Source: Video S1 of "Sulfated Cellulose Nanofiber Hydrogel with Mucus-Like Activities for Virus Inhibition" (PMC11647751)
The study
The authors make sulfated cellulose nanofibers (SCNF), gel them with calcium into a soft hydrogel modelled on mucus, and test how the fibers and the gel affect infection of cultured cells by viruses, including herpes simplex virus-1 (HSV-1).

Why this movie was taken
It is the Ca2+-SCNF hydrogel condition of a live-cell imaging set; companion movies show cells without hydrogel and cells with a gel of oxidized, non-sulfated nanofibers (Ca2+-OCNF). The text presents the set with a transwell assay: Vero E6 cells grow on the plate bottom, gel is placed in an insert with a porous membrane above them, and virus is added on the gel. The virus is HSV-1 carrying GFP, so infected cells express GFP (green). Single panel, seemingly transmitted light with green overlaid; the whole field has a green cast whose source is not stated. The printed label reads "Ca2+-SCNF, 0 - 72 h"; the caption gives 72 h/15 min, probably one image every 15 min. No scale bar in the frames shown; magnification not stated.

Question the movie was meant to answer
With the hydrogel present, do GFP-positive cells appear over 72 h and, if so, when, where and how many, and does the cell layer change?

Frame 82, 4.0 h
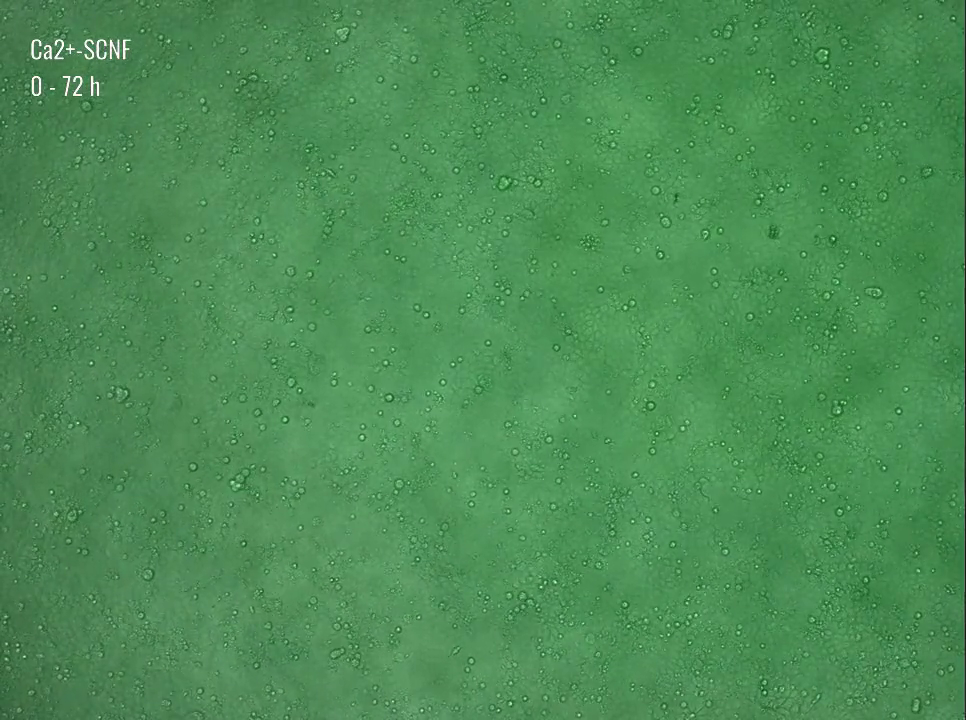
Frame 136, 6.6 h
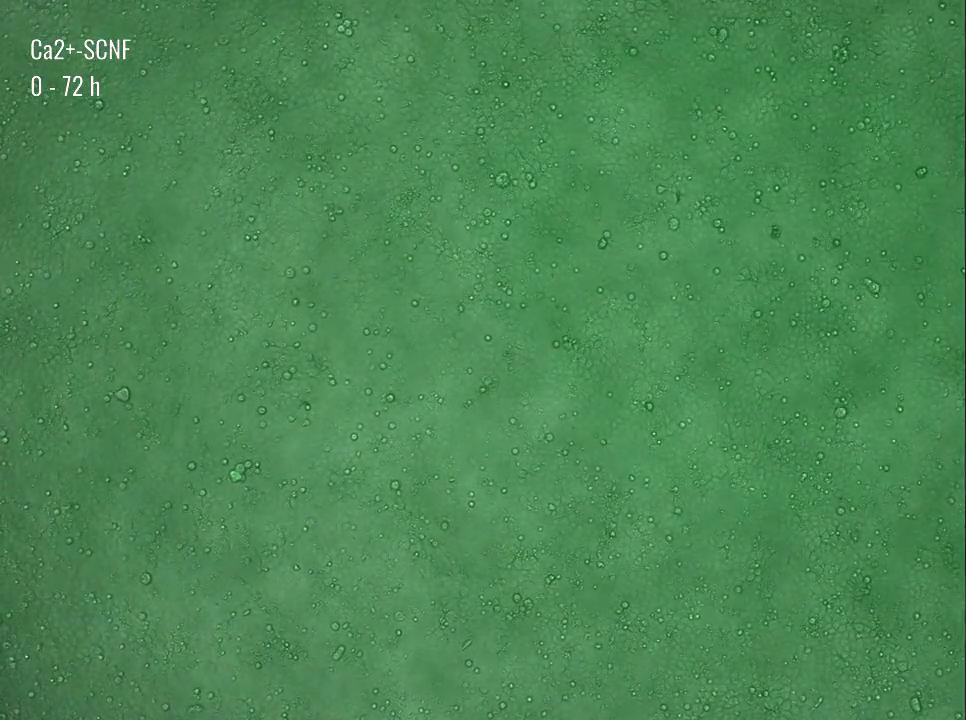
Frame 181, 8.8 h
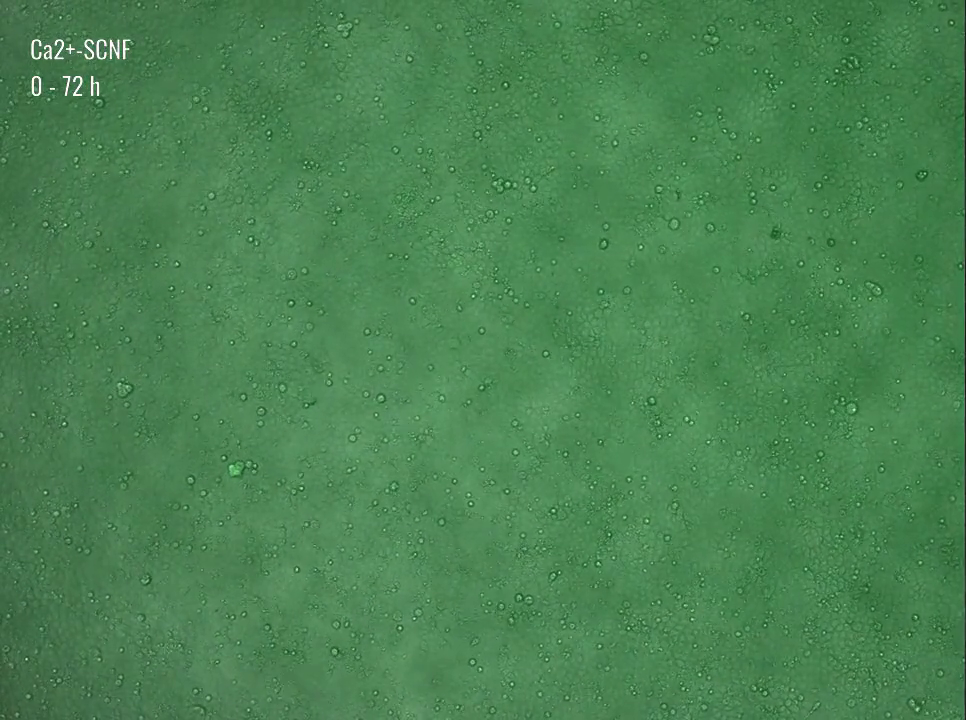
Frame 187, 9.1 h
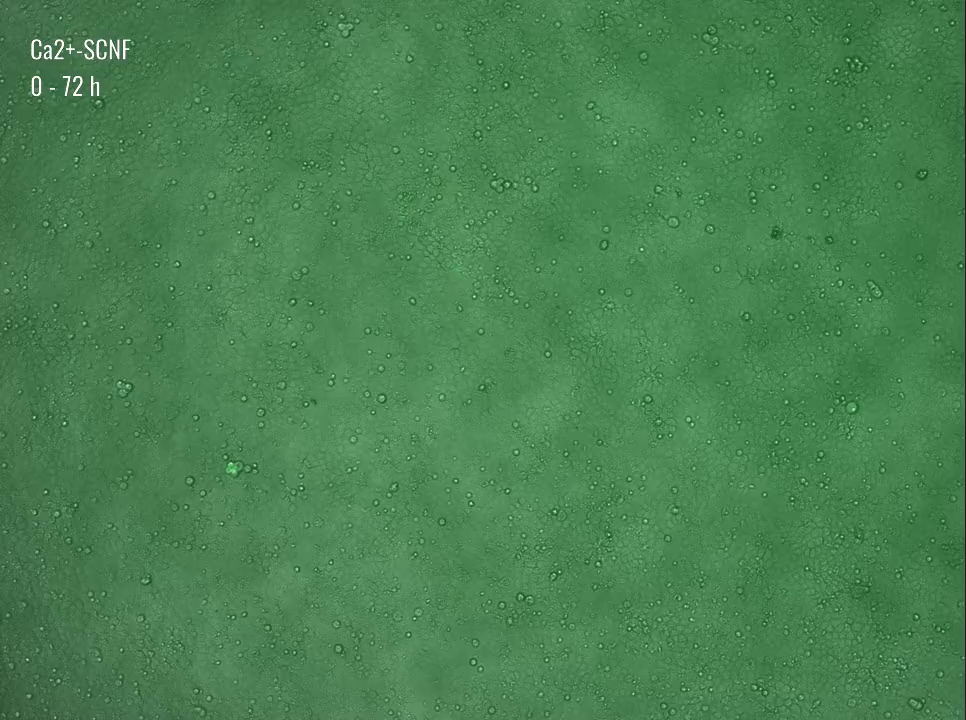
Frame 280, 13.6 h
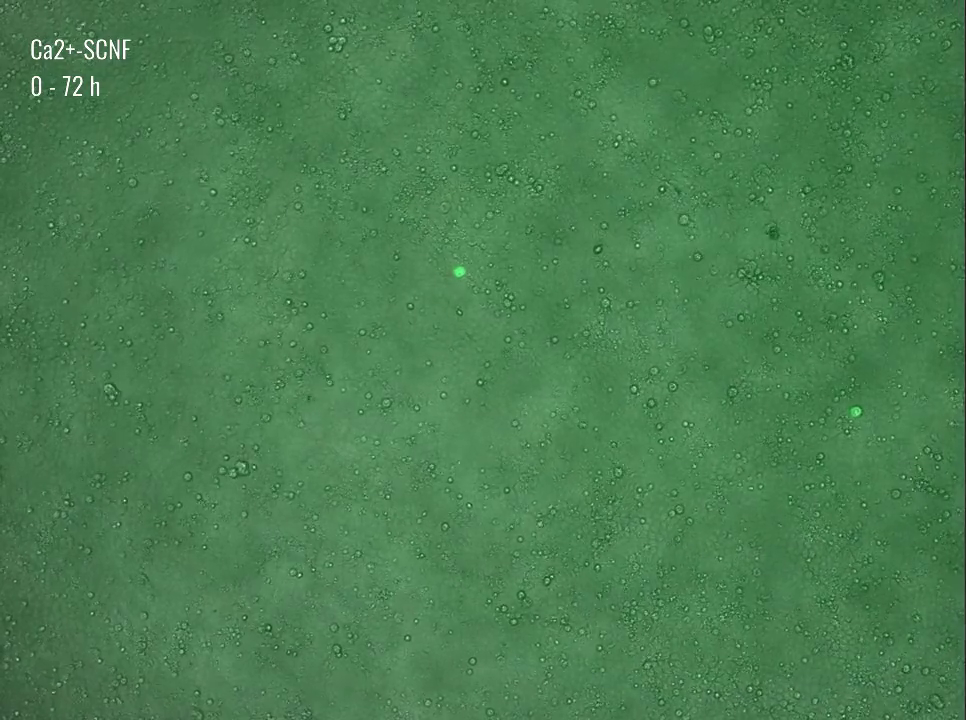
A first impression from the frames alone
A rosette-like disturbance in the sheet at 4 to 14 h sits where a GFP site appears about 25 h later. Seen: from about 4 h to 14 h, cell borders converge in a spiky rosette just below the dark body, without reporter. Fine refractile grains occupy the same spot when the sheet comes into focus at 36 to 39 h. GFP becomes detectable there from about 39 h and is the strongest-growing site at 72 h. Judged by eye against the stationary dark body, the positions coincide to within about one cell. Known: HSV-1 entry receptors such as nectin-1 sit in adherens junctions, and epithelial barriers limit access to them. Inference: an extrusion or junction defect may have left a long-lasting weak point where scarce virus could enter. A local clump of dead cells that simply traps virus, or autofluorescence at an abnormal site, would look similar.

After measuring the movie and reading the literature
Early cell-sheet rosette matching later glow: probably coincidence
A star-shaped disturbance seen in a cell sheet at 10 to 17 hours does lie within about one and a half cell widths of a patch that turns dimly green from about 39 hours, but none of the 11 other late green spots in that movie had a comparably rough start, so no weak point for virus entry has been shown.

The question was whether a disturbance in the Vero sheet marks, a day ahead, where HSV-1 breaks through under a virus-trapping gel. The cause cannot be tested here: there is no junction marker, no virus-free gel movie and no second gel movie. What can be tested, whether rough places predict green sites, came out without support.

The disturbance exists. Just below the dark body, a petalled cluster with rounded bodies at its centre is sharp at 10-17 h; before 9 h it is a loose rough band, and by 18.5 h it is lost to view. Most of the sheet is then out of focus, so the cluster is probably raised or extruding material (inference). When the sheet comes into focus at 28-36 h, the spot is continuous cobblestone with grains, not a hole.

The later green is real too. It is zero at 27-30 h, rises clearly near 39 h and reaches 20 by 72 h. Drift is about 5 px. First green lies about 1.5 cell spacings from the rosette centre; the later patch lies within about one. It is not the strongest site: (516,571) began near 28 h and ends brighter.

Does early roughness predict late green? The target scores at the 99-100th percentile, so the measure can see a rosette. Of the 11 other late sites, none reached the 90th percentile in eight of nine settings, and one did in the ninth. Of the 24 strongest early peaks, one met late green; 0.8 was expected. Some results lean the other way: by eye I marked 5 of 12 late sites against 3 of 24 decoys (p 0.06; 0.12 without the target), and this was only semi-blind; the widest search gave p 0.11. Power is 66% for four truly rough sites in 11, so a weak link could be missed. In the control and OCNF movies, 14 and 25 sites gave p 0.13 and 0.25, a weaker test limited to 2-5 h.

The weak-point mechanism has a further difficulty: without sulfated gel, sheets of the same cells are infected widely. Autofluorescence remains open because the patch is dim, though its late onset and growth count against it.

The paper reports only onset times and endpoints and explains the delay by diffusion. Junction defects that expose nectin-1 to HSV-1 and Listeria entry at extrusion junctions are already known. Deciding the matter needs many gel wells, with rosettes marked in focus before infection, and a virus-free gel control.

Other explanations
1. Crowded, raised or dying cluster more likely to be infected or to express virus for ordinary reasons (cell state, crowding, trapped debris): about 15%. For: rounded bodies at the centre, visible while the sheet is out of focus, suggesting height. Against: no significant association in three movies.
2. Autofluorescence of an abnormal or dying clump: about 8%. For: dim (18.8 against up to 64 for a rounded green cell in the same movie, same measure); no plaque-like spread as in the control. Against: no green at 27-30 h, steady later growth, similar growth at smooth sites. Not testable without a virus-free gel movie.
3. Long-lasting junction defect exposing entry receptors (first reader): about 5%. For: location only; HSV-1 dependence on junctions is known in skin models. Against: sheet looks continuous at 28-36 h; control and OCNF wells are infected widely (99.9th percentile of green excess 45-46 at 20 h against 8 here), so the same cell type does not act as a barrier without sulfated gel. Junction state is untested.
4. Drift, display or splice artefact: about 2%. Drift about 5 px; the exposure jump follows onset.

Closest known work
Nearest: PMC10308952 (opened, passages): HSV-1 infects cells with absent or discontinuous tight-junction staining, where nectin-1 is reachable. Same: junction defect as entry point. Differs: stained keratinocyte and skin models; it also notes that wounded human skin surface did not admit the virus.
PMC2869327 (opened, passages): Listeria enters at multicellular junctions left by extruding cells. Same: extrusion site as entry point. Differs: bacterium, other receptor, polarised cells.
PMC10374626 (opened, passages): HSV-1 infection varies with cell state; crowding and neighbourhood are measured. Differs: HeLa, hours, no prior sheet history.
PMC11164381 (search abstract only): HSV-1 entry into foreskin needed microtrauma. PMC11852777 (search abstract only): measles infectious centres detach after infection.
Left as new: only the timing idea, a visible rosette about 25 h before green, resting on one site and not supported as a rule.

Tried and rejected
Texture of single frames is dominated by floaters, so a registered time median was used, then repeated with strong bodies clipped and three search sizes, same outcome. The first association script returned nothing and was split. A late green peak at (776,232) is the dark body itself and was removed. The faint 2.7-2.8 level at 31-38 h was not accepted as onset.

